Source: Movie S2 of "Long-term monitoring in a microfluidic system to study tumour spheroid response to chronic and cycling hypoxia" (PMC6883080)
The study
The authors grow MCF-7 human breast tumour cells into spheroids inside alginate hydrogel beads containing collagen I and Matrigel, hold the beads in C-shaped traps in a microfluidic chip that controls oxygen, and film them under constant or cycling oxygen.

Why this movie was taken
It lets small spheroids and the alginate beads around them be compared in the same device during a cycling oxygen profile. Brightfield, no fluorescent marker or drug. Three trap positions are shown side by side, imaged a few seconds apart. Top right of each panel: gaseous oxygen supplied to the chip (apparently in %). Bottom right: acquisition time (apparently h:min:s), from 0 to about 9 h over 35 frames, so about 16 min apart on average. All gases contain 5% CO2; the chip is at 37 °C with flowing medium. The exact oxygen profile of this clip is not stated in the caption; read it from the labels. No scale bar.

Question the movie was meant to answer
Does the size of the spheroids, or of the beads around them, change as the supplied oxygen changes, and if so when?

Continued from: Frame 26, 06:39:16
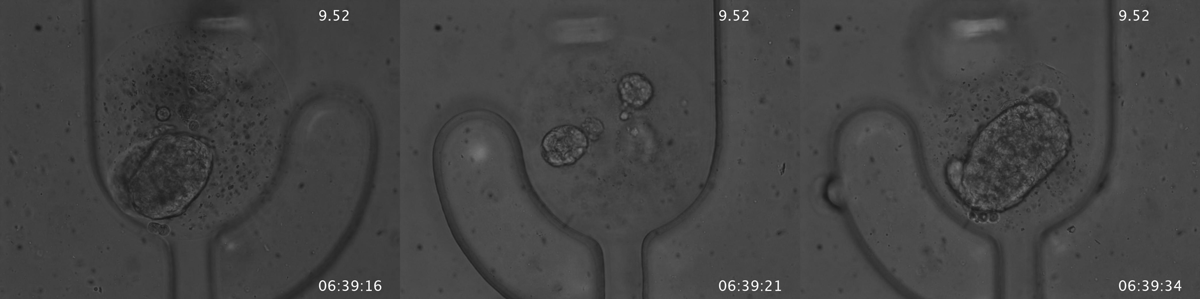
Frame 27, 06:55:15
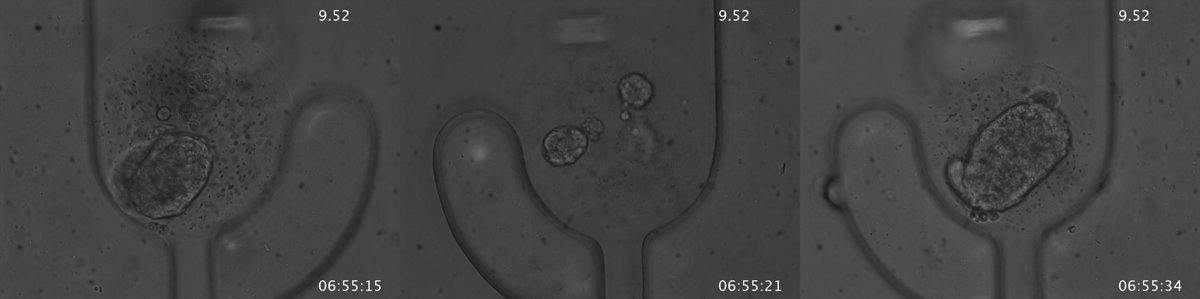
The spheroids go on shrinking through roughly 96 to 112 minutes of restored oxygen. The cluster nearest the trap wall is down to about 10% above its oxygenated area, having lost well over half of its gain in under an hour. Creases have returned between the bulging cells on its lower margin, as expected when cells lose water and no longer press each other into a smooth outline. The elongated spheroid has eased to about 14% and the wall-side main mass to about 18%.

The gel follows the tissue. Granules that had been pushed outward beside the elongated spheroid are moving back toward it, so the surrounding matrix has behaved elastically and has not been permanently rearranged. The bead rims elsewhere hold their places, so the bead is not contracting.

The cluster loses volume faster than it gained it. Swelling in low ATP depends on slow leaks, whereas recovery is driven by active pumping, and swollen cells in general also open channels that release ions; either could explain the difference. Neither is reported here. No blebbing or shedding suggests progressive injury.

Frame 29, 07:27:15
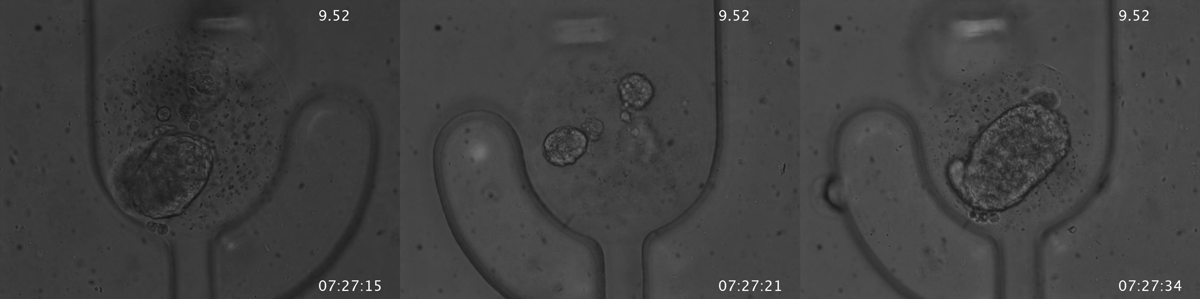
The cluster nearest the trap wall has almost regained its oxygenated size after roughly 128 to 144 minutes of restored oxygen, at about 4% above it, and the elongated spheroid has halved its gain, to about 9%. The wall-side main mass lags at about 17%. It lies against a second lobe and the trap wall, so slower exchange may delay it, but its border with the lobe is also hard to place.

The elongated spheroid's lower margin is drawing back from the three rounded cells that it had overlapped, and the granules beside it are returning, so this is a true retreat of the tissue rather than drift. Its texture remains coarser than at peak size, which fits cells losing water and refracting light more strongly.

Recovery at this scale requires living cells with working membranes, so most cells probably came through nearly four hours without supplied oxygen intact. Brightfield would miss scattered deaths or sublethal injury. The dimming around the wall-side spheroid extends over the cell-free chip and is illumination. The bead rims keep their places apart from the relaxing bulge beside the elongated spheroid.

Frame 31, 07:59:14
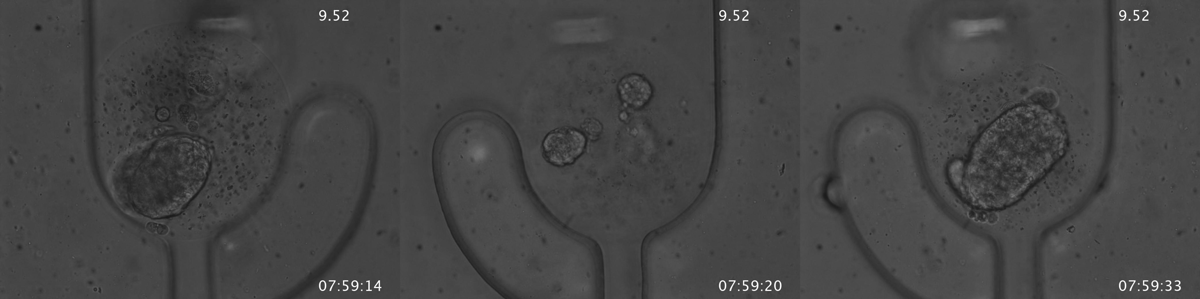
The spheroids keep closing on their original size through roughly 160 to 176 minutes of restored oxygen, but more slowly. The cluster nearest the trap wall is now only about 2% above its oxygenated area, which is within the variation seen before oxygen was withdrawn, and its cells again stand out as separate bulges. The elongated spheroid is at about 6%, clear of most of the overlap with its rounded neighbours, and the wall-side main mass at about 15%.

A slowing return is what volume control predicts, because the drive to expel ions and water weakens as cells near their set point. The granules beside the elongated spheroid have almost regained their starting positions, so the gel has relaxed elastically.

Nearly three hours is long enough for severe, widespread reoxygenation injury to have begun showing as blebbing or loosened margins, and neither is evident. The upper small cluster remains close to its starting size, perhaps a little below it, so it again does not take part visibly.

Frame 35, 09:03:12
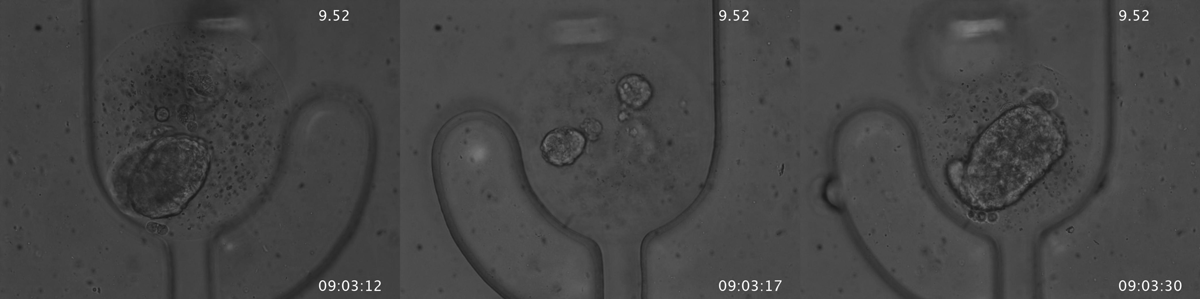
The spheroids have largely recovered after roughly 224 to 240 minutes of restored oxygen, about as long as they spent without it. The cluster nearest the trap wall is back within about 1% of its oxygenated area and the elongated spheroid within about 4%, with its three rounded neighbours standing clear again. The wall-side main mass has shrunk least, to about 13% above its start; an indistinct border with its lobe may account for part of that. The granules pushed aside by the elongated spheroid have returned to within a trace of their original places.

The cells therefore swelled while oxygen was withheld and shrank after its return, with a lag of about an hour each way. Reversal without shedding rules out proliferation as the main cause, and points to ion and water balance that depends on oxygen-linked ATP. The upper small cluster changed by no more than about 3%, so not every cluster responds visibly.

The bead rims moved by less than 1% except for a small reversible bulge next to the elongated spheroid, so the gel does not swell with oxygen; it yields to the tissue. One cycle cannot show how repeatable this is.

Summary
MCF-7 cells, joined by intercellular junctions and held in gel, receive oxygen by diffusion and spend ATP on the ion pumps that set their volume. The supply read 9.52 until about 01:04-01:20, then 0 until about 05:03-05:19, then 9.52 again to 09:03.

Three of the four measured tissues swelled without oxygen and shrank after its return. Size held for the first half hour to hour of oxygen-free supply, then rose steadily from about 02:08-02:24. It peaked at 05:51-06:07, well after oxygen came back. At peak the elongated spheroid and the wall-side main mass covered about 20% more area, and the cluster nearest the trap wall about 15-29%, depending on how its dim flank cell is outlined. By 09:03 the cluster was within about 1% of its starting area and the elongated spheroid within about 4%; the wall-side mass remained about 13% larger. The upper small cluster stayed within about 3%.

Cohesion persisted, with no visible blebbing or shedding. Reduced pumping and lactate accumulation probably drew in water, and restored ATP drove it out. A model of starved tumour spheroids predicts swelling by this route (PMC12889691, preprint), but ions, ATP and pericellular oxygen are not measured here.

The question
Yes for most spheroids, no for the beads. The spheroids swell during oxygen-free supply and shrink after its return, lagging each switch by roughly half an hour to an hour. Sizes were compared after allowing for movement of the whole field, and the trap itself kept its width. The elongated spheroid gained about 13% in width and 11% in length, with its nearby granules pushed outward and later returned, which focus alone cannot explain. The bead rims moved by less than 1%, except for a reversible bulge of under 2% beside the elongated spheroid. A companion movie from the same study shows spheroids swelling at 0% oxygen and shrinking at higher levels over repeated cycles; this clip has only one oxygen-free period.

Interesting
First, the gel yields to the tissue. Granules between the elongated spheroid and the trap wall move outward as it swells, the nearest ones most, and return as it shrinks, while its margin covers and then clears three rounded cells. The swelling spheroid is probably loading an elastic matrix. Confidence is high for the movement and moderate for the mechanics. Embedded beads and confocal stacks would give the stress and the unseen depth.

Second, tissues differ. The cluster nearest the trap wall recovers fastest, the elongated spheroid more slowly and the wall-side mass slowest, while the upper small cluster scarcely responds although it shares a bead with the first. Size and diffusion path may set the speed, but cell state must matter too. Confidence is moderate. An oxygen probe with ATP and sodium sensors in many clusters, plus pump or lactate-transport inhibitors, would test this.

Third, the swelling cluster changes from scalloped to a smooth oval and back, and the elongated spheroid's texture becomes finer as it swells and coarser as it shrinks. Swollen cells may press together and then round up as water leaves. Confidence is moderate for the outline and low for texture, because focus shifted at 06:07. Membrane-labelled cells could be segmented for volume.

